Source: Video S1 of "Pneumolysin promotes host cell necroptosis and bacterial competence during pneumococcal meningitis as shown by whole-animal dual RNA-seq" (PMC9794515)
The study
The authors inject Streptococcus pneumoniae into the hindbrain ventricle of zebrafish larvae as a model of early pneumococcal meningitis, and ask how the bacterial pore-forming toxin pneumolysin affects host and bacterial gene expression.

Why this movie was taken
To follow one host gene, the chemokine cxcl18b (a neutrophil attractant), in living larvae. The larvae are Tg(cxcl18b:eGFP): green reports cells expressing cxcl18b. Only the green channel is shown; no bacterial label is visible. Two larvae are side by side, viewed in the head region. Left (CTRL): injected with PBS. Right (PLY+): injected with about 2,000 CFU of a pneumolysin-deleted strain in which the pneumolysin gene has been restored, so it makes the toxin. Injection was at 2 days post fertilization; larvae were anaesthetised and embedded in agarose, and imaging began 1 h after injection. One frame per hour; the printed clock (hh:mm) runs from 01:00 to 20:00, though whether it counts from injection is not stated. Scale bar 100 µm.

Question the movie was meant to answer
How does the cxcl18b reporter signal behave over time, and where, in the bacteria-injected larva and in the PBS-injected control?

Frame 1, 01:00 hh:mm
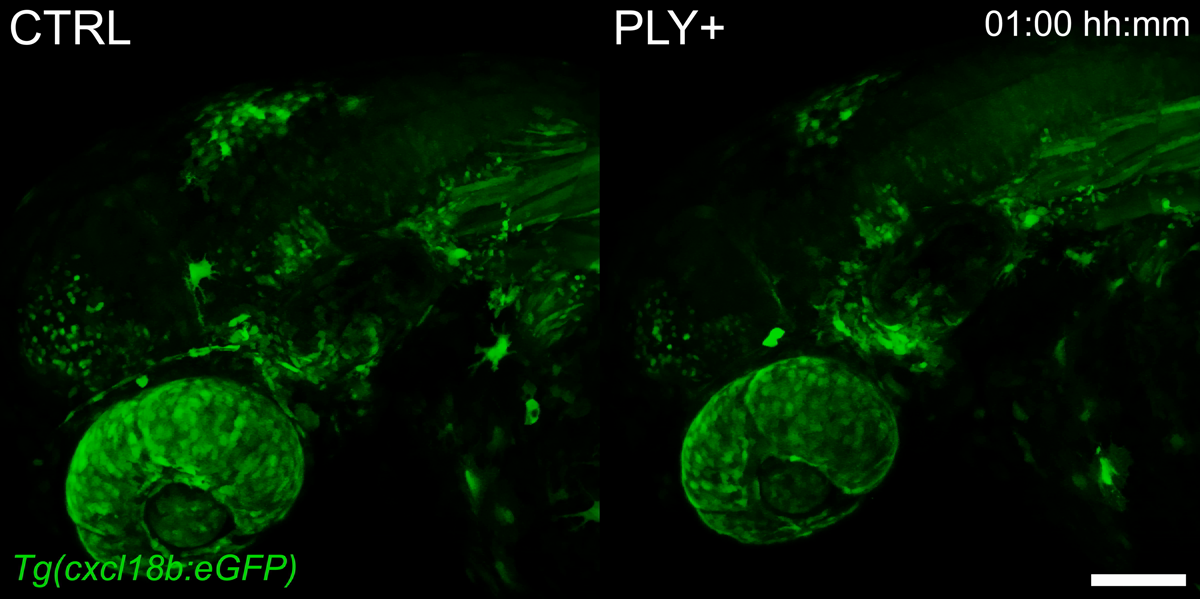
Each larva is a 2-day-old zebrafish whose hindbrain ventricle, a fluid-filled space under a thin roof, has just received PBS or pneumococci that make pneumolysin. This toxin binds membrane cholesterol and assembles into pores; host cells can sense both the damage and the bacteria themselves. In zebrafish mycobacterial granulomas, non-phagocytic stromal cells make Cxcl18b, which attracts neutrophils through Cxcr2 [PMC7053378]. The reporter marks cells that make this signal, not the neutrophils that follow it, and because GFP must be made and mature, and then persists for hours, it lags transcription and is slow to show a shutdown.

At this first time point both larvae already share a patchy expression pattern: the eye, scattered cells at the front of the head, a dorsal cluster on the head, clusters around the dark, rounded area behind the eye that is probably the ear, and elongated trunk muscle fibres. Since PBS gives the same pattern, this is most likely baseline transgene activity, perhaps with some response to the puncture, since tail wounding alone raises cxcl18b mRNA within 2 h in other larvae [PMC6550045]. The infected larva is no brighter; its eye and dorsal cluster are dimmer than the control's, and its hindbrain shows only faint signal. No infection-specific induction is yet visible, so later changes must be judged against each larva's own starting level.

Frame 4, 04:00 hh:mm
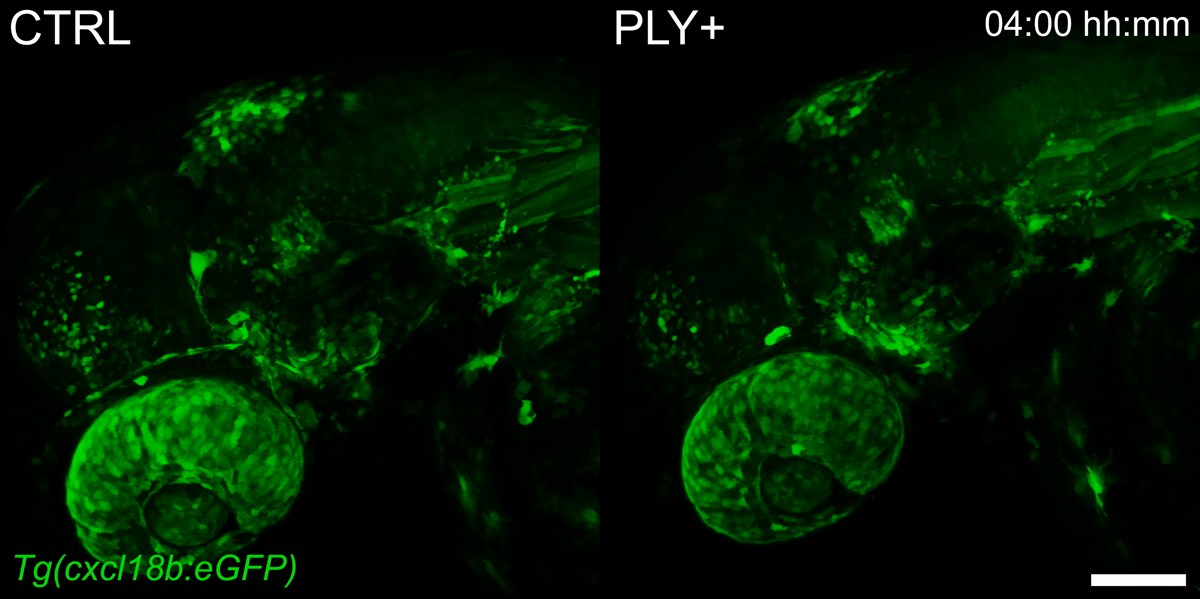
The infected larva shows its first local change: its dorsal head cluster is switching on or strengthening cxcl18b, and its brightly labelled area roughly triples over the three hours, though it stays smaller than the control's. The cells that surround the cluster's dark centre were already there at 01:00 and now brighten, and a large, flat cell at the front edge becomes distinct from 03:00. The control's cluster gains much less, about 15%, while its cells rearrange slightly. A few separate rounded cells also emerge faintly between the infected cluster and the ear by 03:00 to 04:00. This could be early induction near the infected ventricle, delayed by GFP maturation, but cells shifting into view or healing around a puncture would look similar, so toxin sensing is not yet shown.

Elsewhere the pattern holds. The back of the infected hindbrain has only faint, diffuse signal, and the clusters around the ear keep roughly their starting brightness, which supports reading them as baseline expression. Isolated branched cells in both larvae reshape their processes while staying nearly in place; a control cell above the eye, for example, draws into a teardrop. Since PBS larvae show this too, it is probably ordinary cell behaviour rather than infection-driven migration.

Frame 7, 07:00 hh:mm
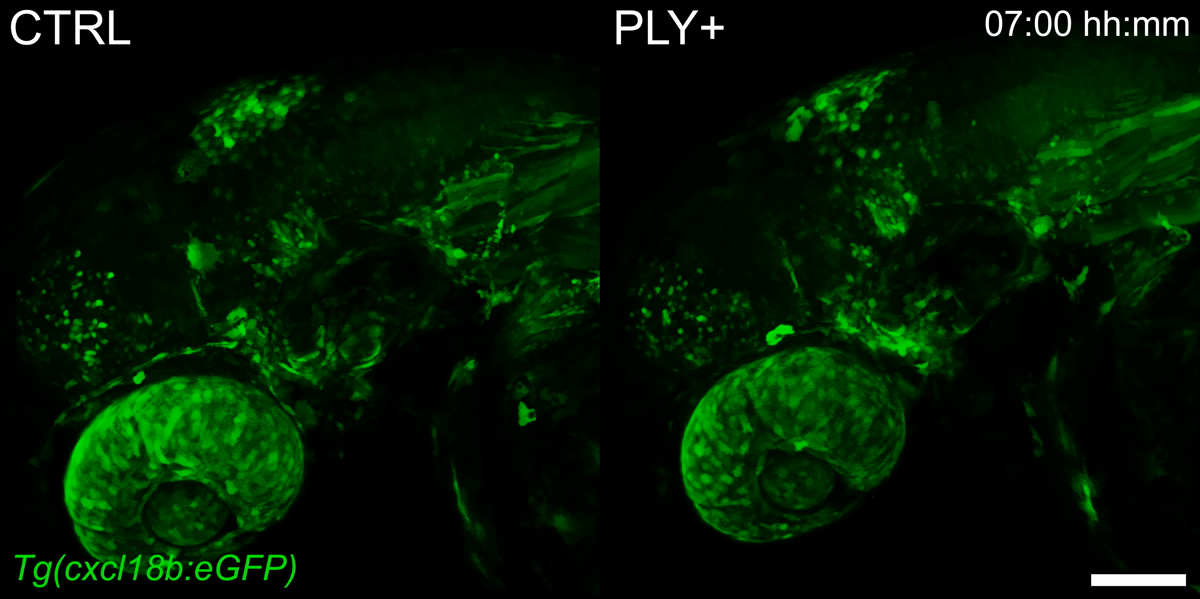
The infected larva is now recruiting new cells into cxcl18b expression, the clearest difference from the control so far. Between the dorsal head cluster and the cluster in front of the ear, the separate rounded cells that were faint at 04:00 become distinct, a few of them by 05:00, and more join and brighten by 07:00. They brighten roughly in place, which favours promoter activation with GFP building up over migration of already labelled cells. The same gap in the PBS larva holds a few dim cells that do not brighten. Reporter-positive cells at the front of the infected head also become more numerous, but they only reach about the number the control had from the start, so this may be catching up with a baseline pattern rather than a response to infection.

The dorsal cluster gains cells along its lower edge as its dark centre narrows, and the flat cell at its front edge is joined by bright neighbours. The infected eye stays about equally bright, arguing against a general brightness change. Toxin damage or bacterial products could drive this induction; without a toxin-deficient infection here, they cannot be separated. The cells' identity is unclear.

Branched cells still reshape in both larvae, including the control's teardrop cell, which becomes broader and dimmer.

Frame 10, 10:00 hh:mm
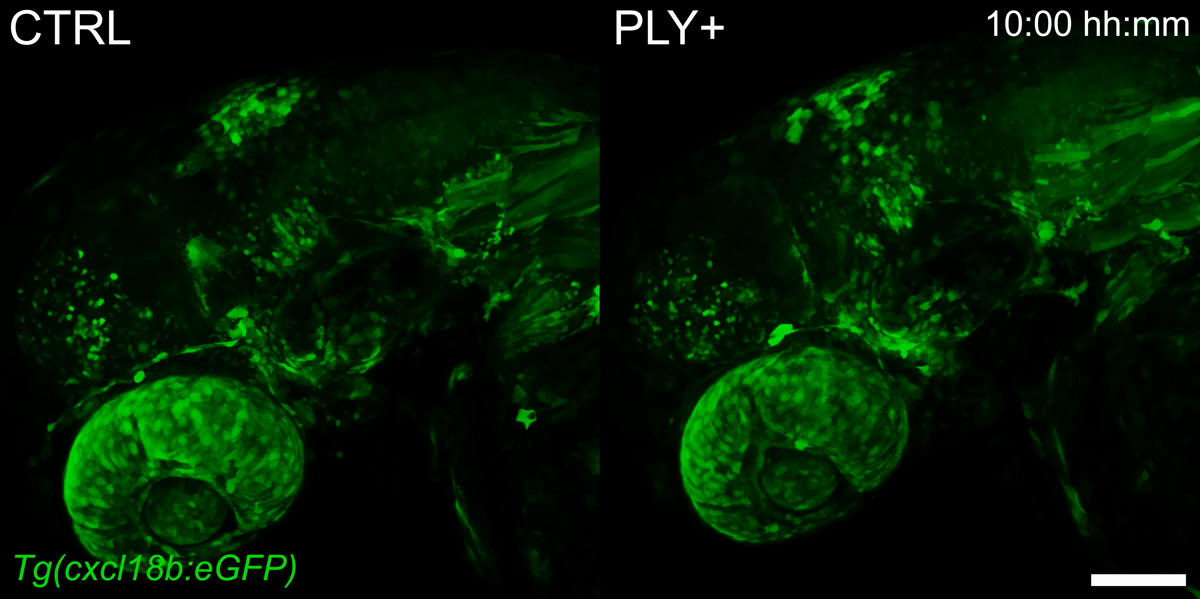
The infected larva keeps strengthening cxcl18b expression in the zone where it first recruited new cells. Between the dorsal head cluster and the cluster in front of the ear, rounded cells brighten from hour to hour and fainter ones appear among them, so by 10:00 the gap has become a nearly continuous band. Most brighten close to where they were, and the gain is gradual, as expected if the promoter stays active while stable GFP accumulates. The band lies beside the hindbrain, so ventricular bacteria or spreading inflammatory signals could be driving it, though no bacteria are visible here.

The PBS larva forms no such band: its gap keeps the same low signal. Its dorsal cluster becomes more compact, and one large, flat, dim cell at the front edge stretches away from it, perhaps as the tissue remodels.

At the front of the infected head the number of bright cells now rises only slightly, so that region is still not a clear infection response. The anterior trunk muscle of the infected larva is about 30% brighter than at the start, with the gain still building since 07:00, while the control's muscle stays level. This could be a weak, more distant response, or muscle maturing at a different pace in the two animals.

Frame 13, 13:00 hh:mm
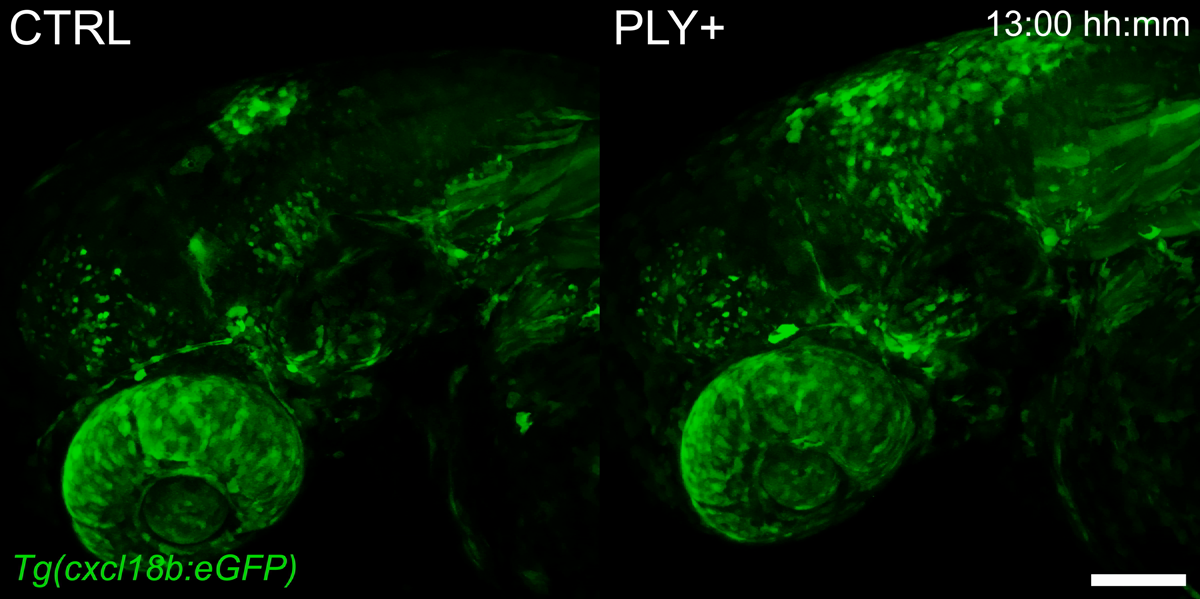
The infected larva now switches on cxcl18b across the back of the hindbrain, in tissue that had only faint signal at 10:00. Scattered dim cells appear behind the dorsal cluster by 11:00, many are distinct by 12:00, and by 13:00 they form a dense, bright field along the dorsal head toward the trunk muscle, continuous with the earlier band beside the ear. Over at least 100 µm of this strip the signal begins to climb at nearly the same time, shortly after 11:00, and no stream of labelled cells crosses from the older cluster, which points to widespread promoter activation rather than migration. Because GFP lags, transcription probably began before 11:00.

The close packing suggests a covering layer, perhaps ventricle roof or overlying skin, though depth is unclear. Growing bacteria, accumulating toxin damage or cytokines relayed between cells could explain the spread.

A weaker response starts in the same hours well away from the hindbrain. Flat, dim cells emerge below and behind the ear toward the heart and yolk, where labelled cells more than double in number, and similar cells appear over the forehead. They look like skin, so a signal travelling through the surface layer or the circulation is possible. The PBS larva gains no such cells; its hindbrain stays dim and its dorsal cluster compact.

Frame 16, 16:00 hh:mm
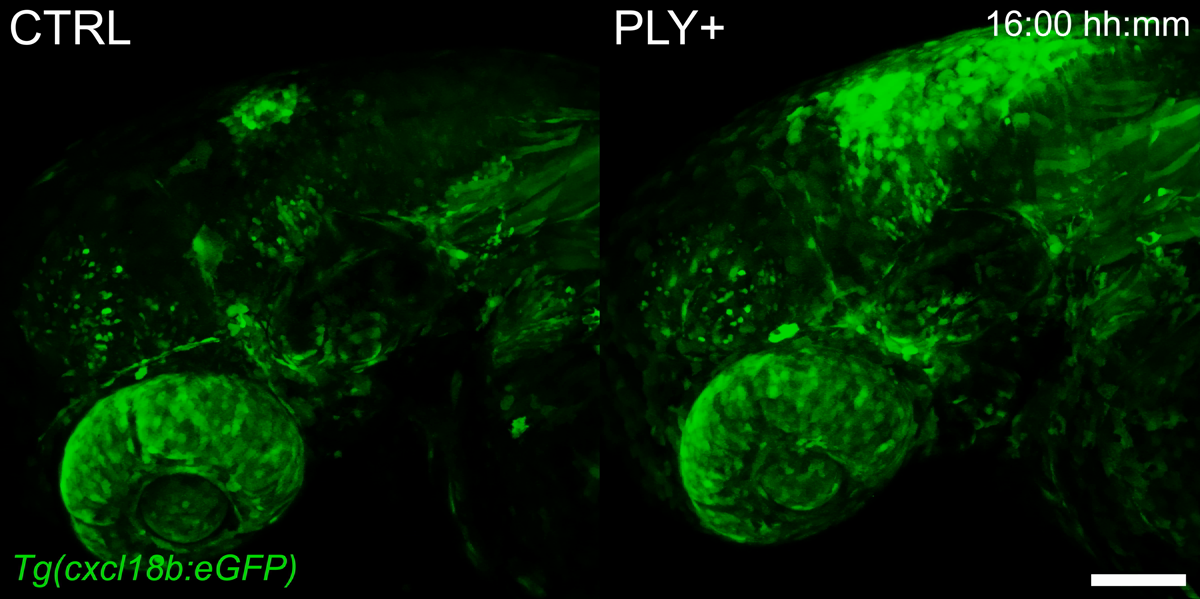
The infected larva is amplifying cxcl18b expression most strongly in tissue it had already recruited. Over the back of the hindbrain, the scattered bright cells of 13:00 brighten together each hour, and dim neighbours fill the gaps between them, until by 16:00 the dorsal field is an almost unbroken sheet extending toward the trunk, with nearly twice the bright area it had at 13:00. The cells largely keep their places, so continued transcription plus accumulating stable GFP explains this better than arrival of labelled cells. The brightest cells now reach the display limit, but the dimmer parts of the field keep rising at a steady hourly rate, so there is no sign of slowing yet.

The response stays strongest dorsally and thins toward the ear, leaving a dim wedge in front of the trunk muscle. This fits a source in or near the ventricle, though cell types may also differ in responsiveness.

The weak response far from the hindbrain is widening too. Flat cells below and behind the ear and over the forehead are more numerous and brighter than at 13:00, perhaps through relayed cytokines or spreading bacteria.

The PBS larva gains no such cells, so prolonged imaging alone does not explain the induction. In its cluster in front of the ear, cells move apart into an arc around a dimmer centre, probably as normal tissue rearrangement.

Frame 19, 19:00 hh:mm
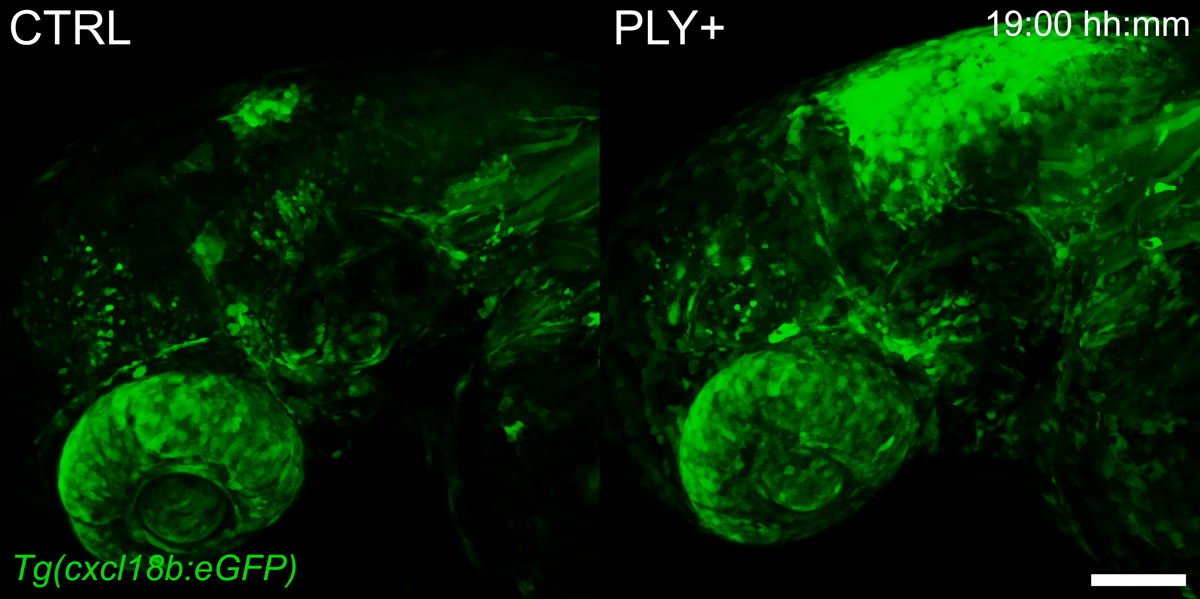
The infected larva keeps building cxcl18b reporter within the hindbrain territory it already recruited, without carrying the strong response across the whole head. At the front of the dorsal field, cells still partly separable at 16:00 merge hour by hour into one saturated patch, and gaps farther back fill in. GFP output therefore still exceeds its loss. In tissue below saturation the hourly gain is smaller than around 14:00, so accumulation may be slowing, though stable GFP would keep rising even if transcription had begun to fall.

The field's front edge stays abrupt and the wedge before the trunk muscle stays dim. A freely spreading signal alone should give softer edges, so tissue boundaries or differences in cell responsiveness probably help confine the strong response.

At the field's lower tip above the ear, two groups of small, partly elongated cells come together, forming a loose ring around a dimmer centre by 18:00. The control's cluster at the same place has taken up a similar open arrangement, so this is probably development rather than toxin injury.

The weaker outer response is still growing: flat cells below and behind the ear become more numerous, and elongated bright cells appear at the front of the head. The PBS larva shows no such spread.

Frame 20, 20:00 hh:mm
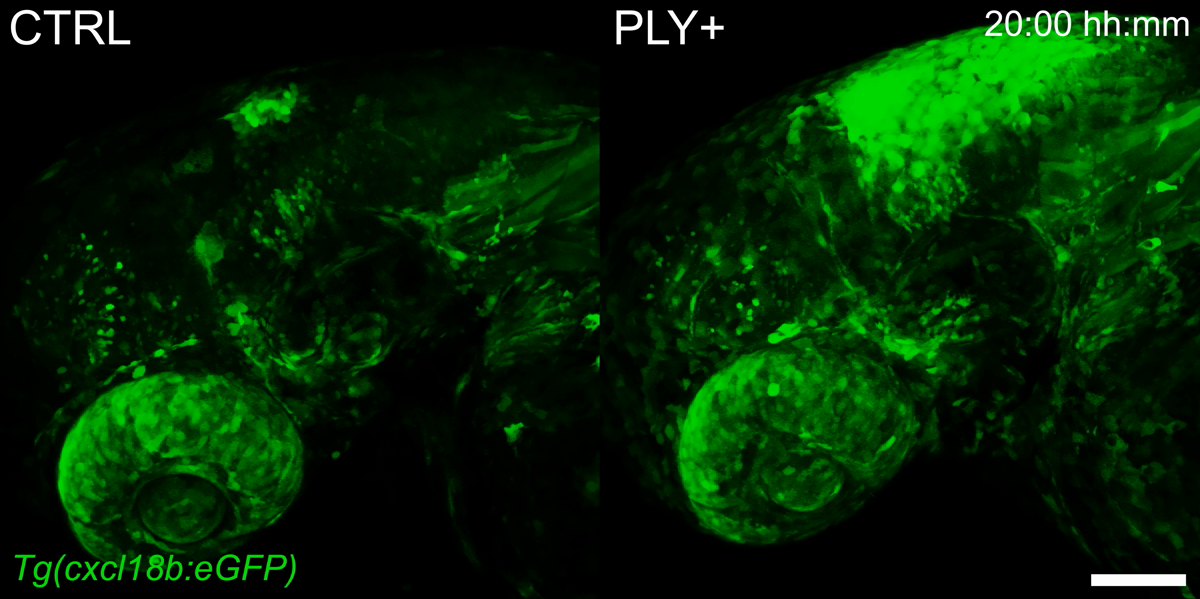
The infected larva ends the movie with its hindbrain still in a sustained cxcl18b response. In the last hour a few more gaps in the dorsal sheet close and its saturated area grows by about a fifth; tissue at the sheet's margins that is not saturated also brightens by several percent. GFP is therefore still accumulating at 20:00, with no plateau in the tissue where one could be seen, although stable GFP means this does not show that transcription is still at its peak. The sheet keeps its abrupt front edge and the dim wedge before the trunk muscle, so the strong response remains regional.

Beyond it, a weak response now covers much of the surface: flat, skin-like cells over the forehead and below and behind the ear stay labelled and slightly brighter. The ring of small cells at the sheet's lower tip persists with little change.

The PBS larva keeps its baseline pattern, with its own open arc of cells in front of the ear, so injection and imaging alone do not explain the induction. With one larva per condition and no toxin-deficient infection shown, the movie links the response to infection, but not specifically to pneumolysin; neutrophil recruitment is also not visible.

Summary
The hindbrain of the infected larva mounts a delayed, strong cxcl18b response that builds on existing expression. At 01:00 both larvae already express the reporter in the eye, the front of the head, a dorsal cluster, cells around the ear and trunk muscle. By 04:00 the infected dorsal cluster has about tripled its bright area and faint rounded cells appear between it and the ear; these are distinct by 07:00 and a band by 10:00. From 11:00 to 13:00 many cells across the back of the hindbrain switch on almost together, and by 16:00 they form a nearly unbroken sheet that saturates toward 20:00. The cells brighten mostly in place, which favours promoter activation and accumulation of stable GFP over migration. From about 12:00 a weaker response also spreads through flat, skin-like cells over the forehead and below and behind the ear. Bacteria, toxin damage or relayed cytokines could trigger this. In other zebrafish work, Cxcl18b attracts neutrophils through Cxcr2 [PMC7053378]; neither step is visible here. The PBS larva forms neither the sheet nor the outer response, and its dorsal cluster becomes more compact.

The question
The reporter rises progressively in the infected larva, most strongly over the dorsal hindbrain, while the PBS larva keeps roughly its baseline pattern. The 01:00 frame shows the shared starting pattern, 04:00 the first faint divergence and 07:00 the first clear one; 13:00 shows the broad induction, and 16:00 and 20:00 its amplification. Weaker signal spreads over the forehead and below and behind the ear, and anterior trunk muscle brightens by about 30% by 10:00 in the infected larva only. The movie clearly answers where and when the reporter diverges in these two larvae. It answers only partly how transcription behaves, because GFP lags and the brightest tissue saturates; tissue below saturation is still gaining at 20:00, more slowly than around 14:00. One larva per condition and no toxin-deficient infection leave reproducibility and pneumolysin dependence untested.

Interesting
First, the hindbrain recruits cells in two steps: a band beside the ear by 10:00, then a near-synchronous dorsal field by 13:00, whose signal starts to climb within about half an hour over at least 100 µm. Bacterial growth past a threshold or a cytokine relay could explain this. The timing is clear, the cause speculative. Imaging labelled bacteria with the reporter, with and without cytokine blockade, would test it.

Second, the strong response keeps an abrupt front edge from 16:00 to 20:00, perhaps set by the ventricle's limit or by cell competence. The front edge is fairly certain, its cause is not. The straight rear border of the dim wedge should not be read as the limit of the response: the front of the first muscle block makes a similar edge in the control, and an image-joining seam cannot be excluded. Ventricle dye, tissue markers and single-tile imaging would test both.

Third, a weak response appears far from the injected ventricle: labelled cells below and behind the ear increase several-fold between 10:00 and 20:00, while the control's stay level. The spread is clear in this larva; whether it follows disseminating bacteria, circulating toxin or signals passed through the skin is a guess. Labelled bacteria and a skin marker, compared with a pneumolysin-deleted infection, would separate these. By contrast, the ring of small cells above the ear by 18:00 has a counterpart in the control, so it is probably development rather than injury.

